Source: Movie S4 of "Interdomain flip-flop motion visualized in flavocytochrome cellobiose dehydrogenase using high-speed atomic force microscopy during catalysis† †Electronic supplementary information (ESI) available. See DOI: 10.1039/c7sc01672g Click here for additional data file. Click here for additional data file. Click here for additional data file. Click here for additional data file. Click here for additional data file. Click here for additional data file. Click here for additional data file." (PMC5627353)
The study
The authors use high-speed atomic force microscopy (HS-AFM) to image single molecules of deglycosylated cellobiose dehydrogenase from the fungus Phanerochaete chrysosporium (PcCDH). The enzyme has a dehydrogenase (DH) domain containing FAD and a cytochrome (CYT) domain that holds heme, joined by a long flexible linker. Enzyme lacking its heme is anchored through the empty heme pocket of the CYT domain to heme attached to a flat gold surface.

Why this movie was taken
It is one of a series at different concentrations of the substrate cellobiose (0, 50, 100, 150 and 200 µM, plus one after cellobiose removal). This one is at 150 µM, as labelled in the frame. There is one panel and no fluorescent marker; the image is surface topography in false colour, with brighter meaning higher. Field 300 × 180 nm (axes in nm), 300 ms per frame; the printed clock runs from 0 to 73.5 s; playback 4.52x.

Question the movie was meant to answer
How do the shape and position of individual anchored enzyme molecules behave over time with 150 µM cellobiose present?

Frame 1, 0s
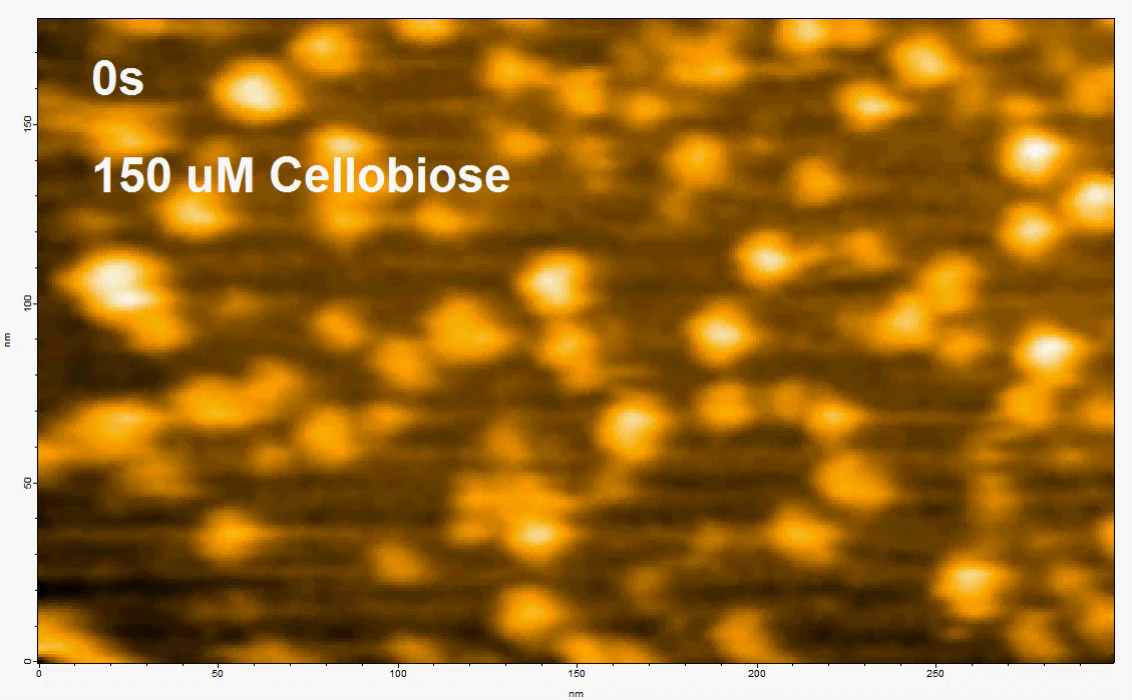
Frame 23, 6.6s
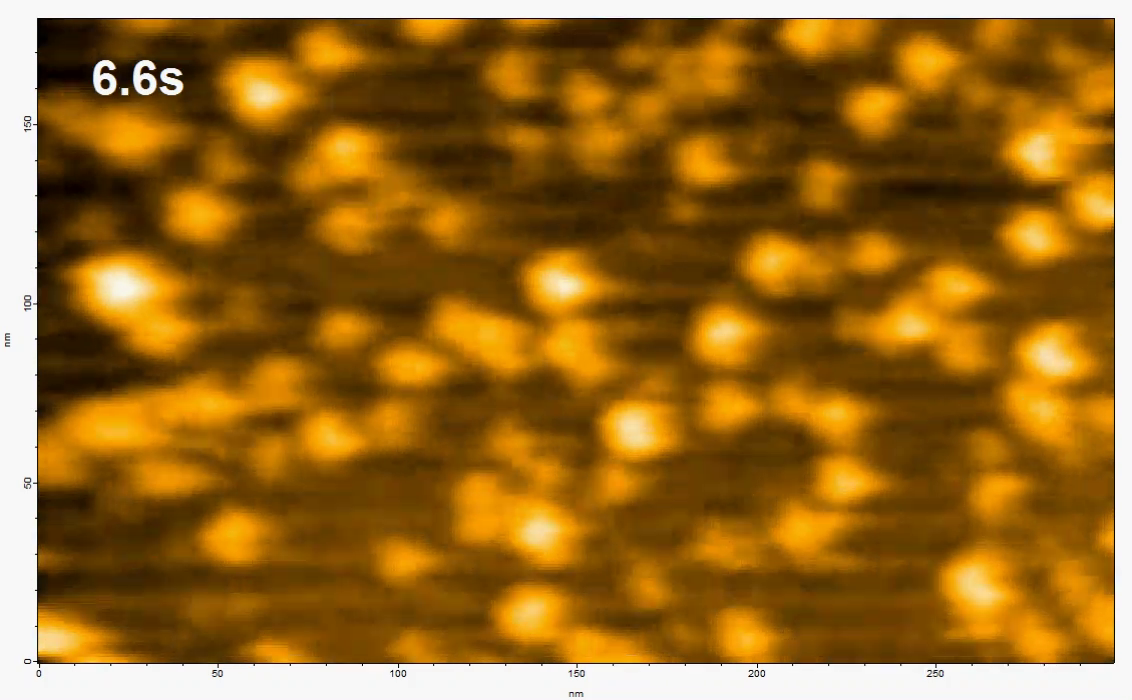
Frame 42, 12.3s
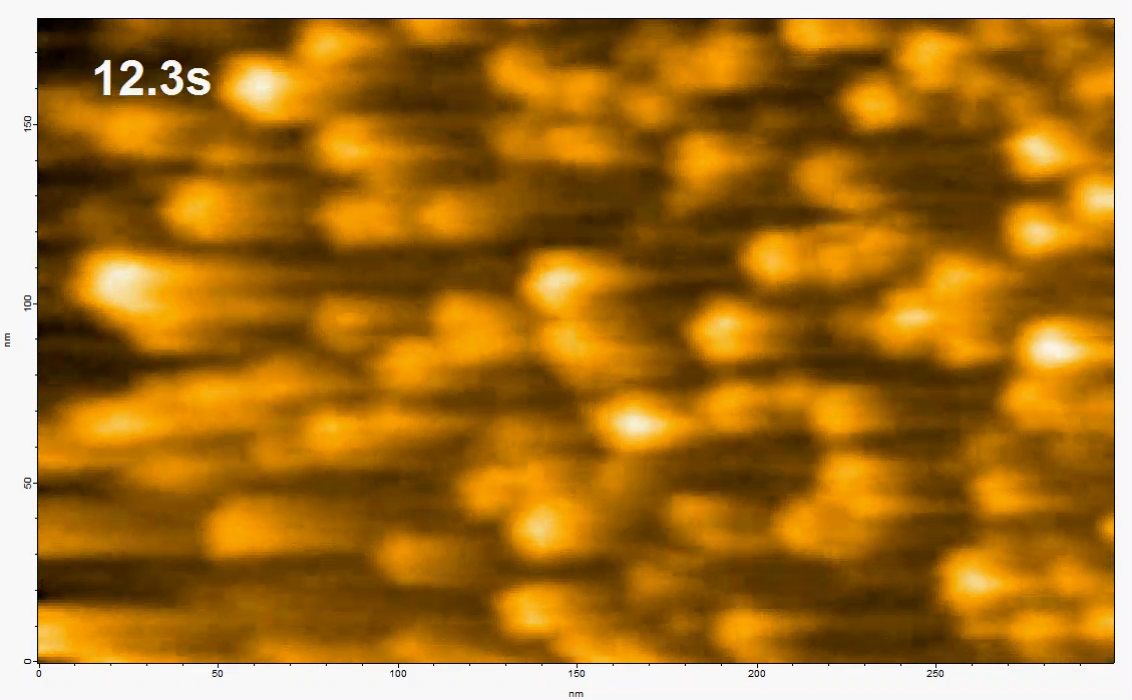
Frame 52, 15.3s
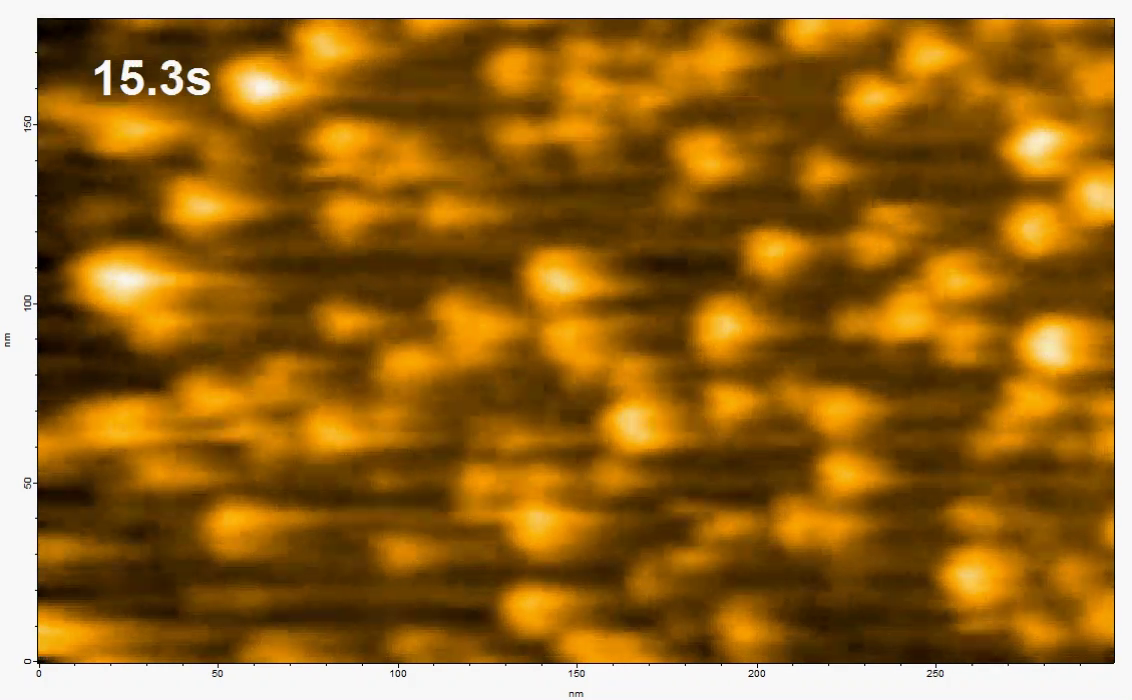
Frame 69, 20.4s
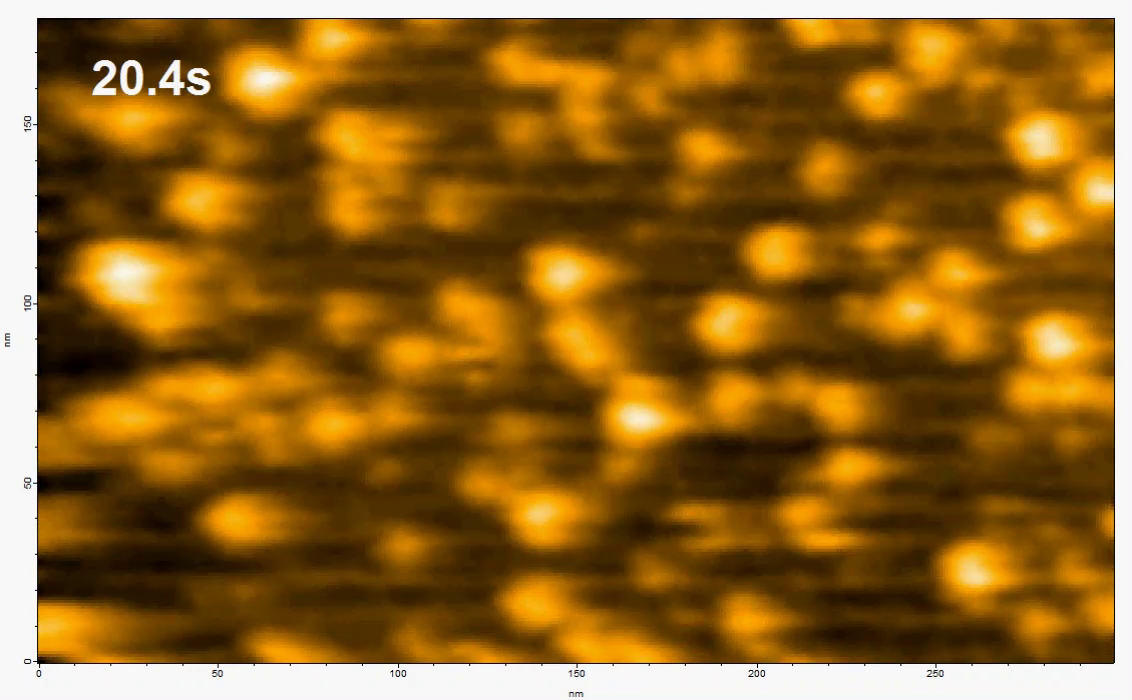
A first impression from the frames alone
Local mobility seems to appear between 100 and 150 µM cellobiose and vanish after washing. Seen here: many low parts fluctuate throughout, while tall molecules hold their sites. From the earlier summary's comparison, not from these frames: 14-17 strongly fluctuating spots per third of this movie and 10-18 at 200 µM, against none at 0 and 50 µM, at most one at 100 µM and none after substrate removal. Inference: substrate turnover may free the DH domain from a closed or surface-resting form, and the jump looks more like a threshold than a gradual rise. The 150 and 200 µM movies share a field and have higher background noise, so field and noise are confounded with dose.

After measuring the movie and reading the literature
Enzyme motion jumps between doses, and between fields
In single movies per dose, parts of anchored enzymes fluctuate much more at 150 and 200 µM of their sugar substrate than at 0 or 50 µM or after washing, but every large change coincides with a change of imaged area, so a dose threshold is not shown.

Cellobiose dehydrogenase has two domains that must meet to pass electrons and part to hand them on. The movies ask whether the free domain moves when substrate arrives.

What is missing comes first. There is one movie per dose, no inactive mutant or inhibitor, and no field followed across the jump. The cause is therefore untested.

The motion itself is seen. After removing drift and edge effects, each of 6 windows (10.8 s) at 150 µM holds 23-34 strongly fluctuating spots, and each of 3 usable windows at 200 µM holds 19-34. The 0 and 50 µM movies hold 0-3 (11 windows) and the washed sample 0-1 (5 windows). Matching noise gave only 0-3 spots in 16 of 16 still windows. Artificial hopping blobs at half contrast were all found, but fainter ones were partly missed. The motion often forms a crescent beside a still molecule, as a domain circling its anchor would; a loose neighbour could look the same.

Two parts of the first reading fail. First, 100 µM is not still: 2-9 spots in 6 of 6 windows, two sites recurring in 5 of 6. Second, the confounding is worse than suspected. The 0 and 50 µM movies share one field, 150 and 200 µM share another, and the 100 µM and wash movies match neither. On the same 53 molecules, 50 µM looks slightly stiller than 0. On the same 45 molecules, moving area and spots do not differ between 150 and 200 µM, though correlation falls slightly. Every large change coincides with a new field. Mobile places persist from 150 to 200 µM (3 of 3 windows above all shifted controls), so local anchoring may matter.

The paper already reports stillness without substrate, motion with it and recovery after washing, plotted as a gradual rise. Its frame-to-frame correlation is noise-sensitive: matching noise lowers a 0 µM window from about 0.97 to 0.92, my value at 150 µM. Some of the published slope could be noise; the localised spots are not. A separate height change at 5 mM supports a substrate effect.

A threshold also fits poorly with published KM values of 0.04-0.08 mM, and surface-bound enzyme was active in 50 µM cellobiose.

My judgement: substrate probably raises motion (about 0.65); a real threshold between 100 and 150 µM is unlikely (about 0.1); field or session differences may explain much of the jump. What is new is a caution. The test is one field followed through every dose and a wash, with inactive-mutant and inhibitor controls.

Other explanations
1. Field, anchoring or session differences (loosely bound protein, tip, force) cause most of the jump; about 0.25-0.3. For: every large change crosses a field change; background noise changes with it; mobile sites persist from 150 to 200 µM; Fig. S8b shows horizontally streaked protein during immobilisation with no cellobiose stated, by eye. Against: order follows dose with 100 µM between; molecule number and spacing are similar (57-66 per window, 18-20 nm, 0-200 µM).
2. True dose threshold (cooperative freeing of DH); about 0.1. For: 2-9 to 23-34 spots. Against: motion at 100 µM in 6 of 6 windows; published KM 0.04-0.08 mM, kcat about 26-28 per s with DCIP predicts about 38-55 % saturation at 50 µM and 65-79 % at 150 µM (inference); product from surface enzyme was detected in 50 µM cellobiose, yet the 50 µM field is still. Caveat: turnover with oxygen on this surface is not quantified.
3. Imaging noise alone; under 0.05 for spots. It does lower CC: matching noise took a 0 µM window from about 0.97 to 0.92, the 150 µM value, so CC alone is not safe.
4. Elapsed time, tip wear or product build-up under successive additions (order inferred from the 2-8 µL additions); not separable, though the wash is still.
5. Tip pushing of surface protein; force was not varied, not testable here.

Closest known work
Nearest: PMC5627353 (source, opened): same substrate-triggered motion, dose series and return after washing. Left as new is only a re-analysis: field change coincides with the jump, no clear dose effect on the same molecules, and noise sensitivity of CC. PMC4507011 (passages opened): X-ray and SAXS show open and closed CDH; no dose series. PMC4676925 (passages opened): pH and divalent cations control domain closure; not single-molecule. PMC7789494 (passages opened): PcCDH kinetics, cellobiose KM 0.08 mM and earlier 0.04 mM. PMC10726044 (passages opened): SAXS of variants, cites the source. PMC10278072 (opened; no match for AFM terms). Five CDH searches and one HS-AFM search surfaced no repeat of the experiment.

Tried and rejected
First two drift corrections failed on the 50, 200 µM and wash movies because the stage was recentred; their spot counts and CCs are discarded. A check errored; a check returned nothing. A check's drift values are unreliable, but its field matches agree with a check. Noise as cause of spots rejected. Low sensitivity rejected for half-contrast motion only. Smearing within 150 µM rejected. A 150 to 200 µM increase in one window pair (19 vs 29 spots, CC 0.920 vs 0.896, p = 0.004) was not upheld in area or spots over all windows, though CC stays slightly lower. Chance overlap of sites tested by shifting: map correlation exceeds all 96 shifts for 3 of 3 windows; peak proximity for 2 of 3, the other matched or beaten by 4 % of shifts.

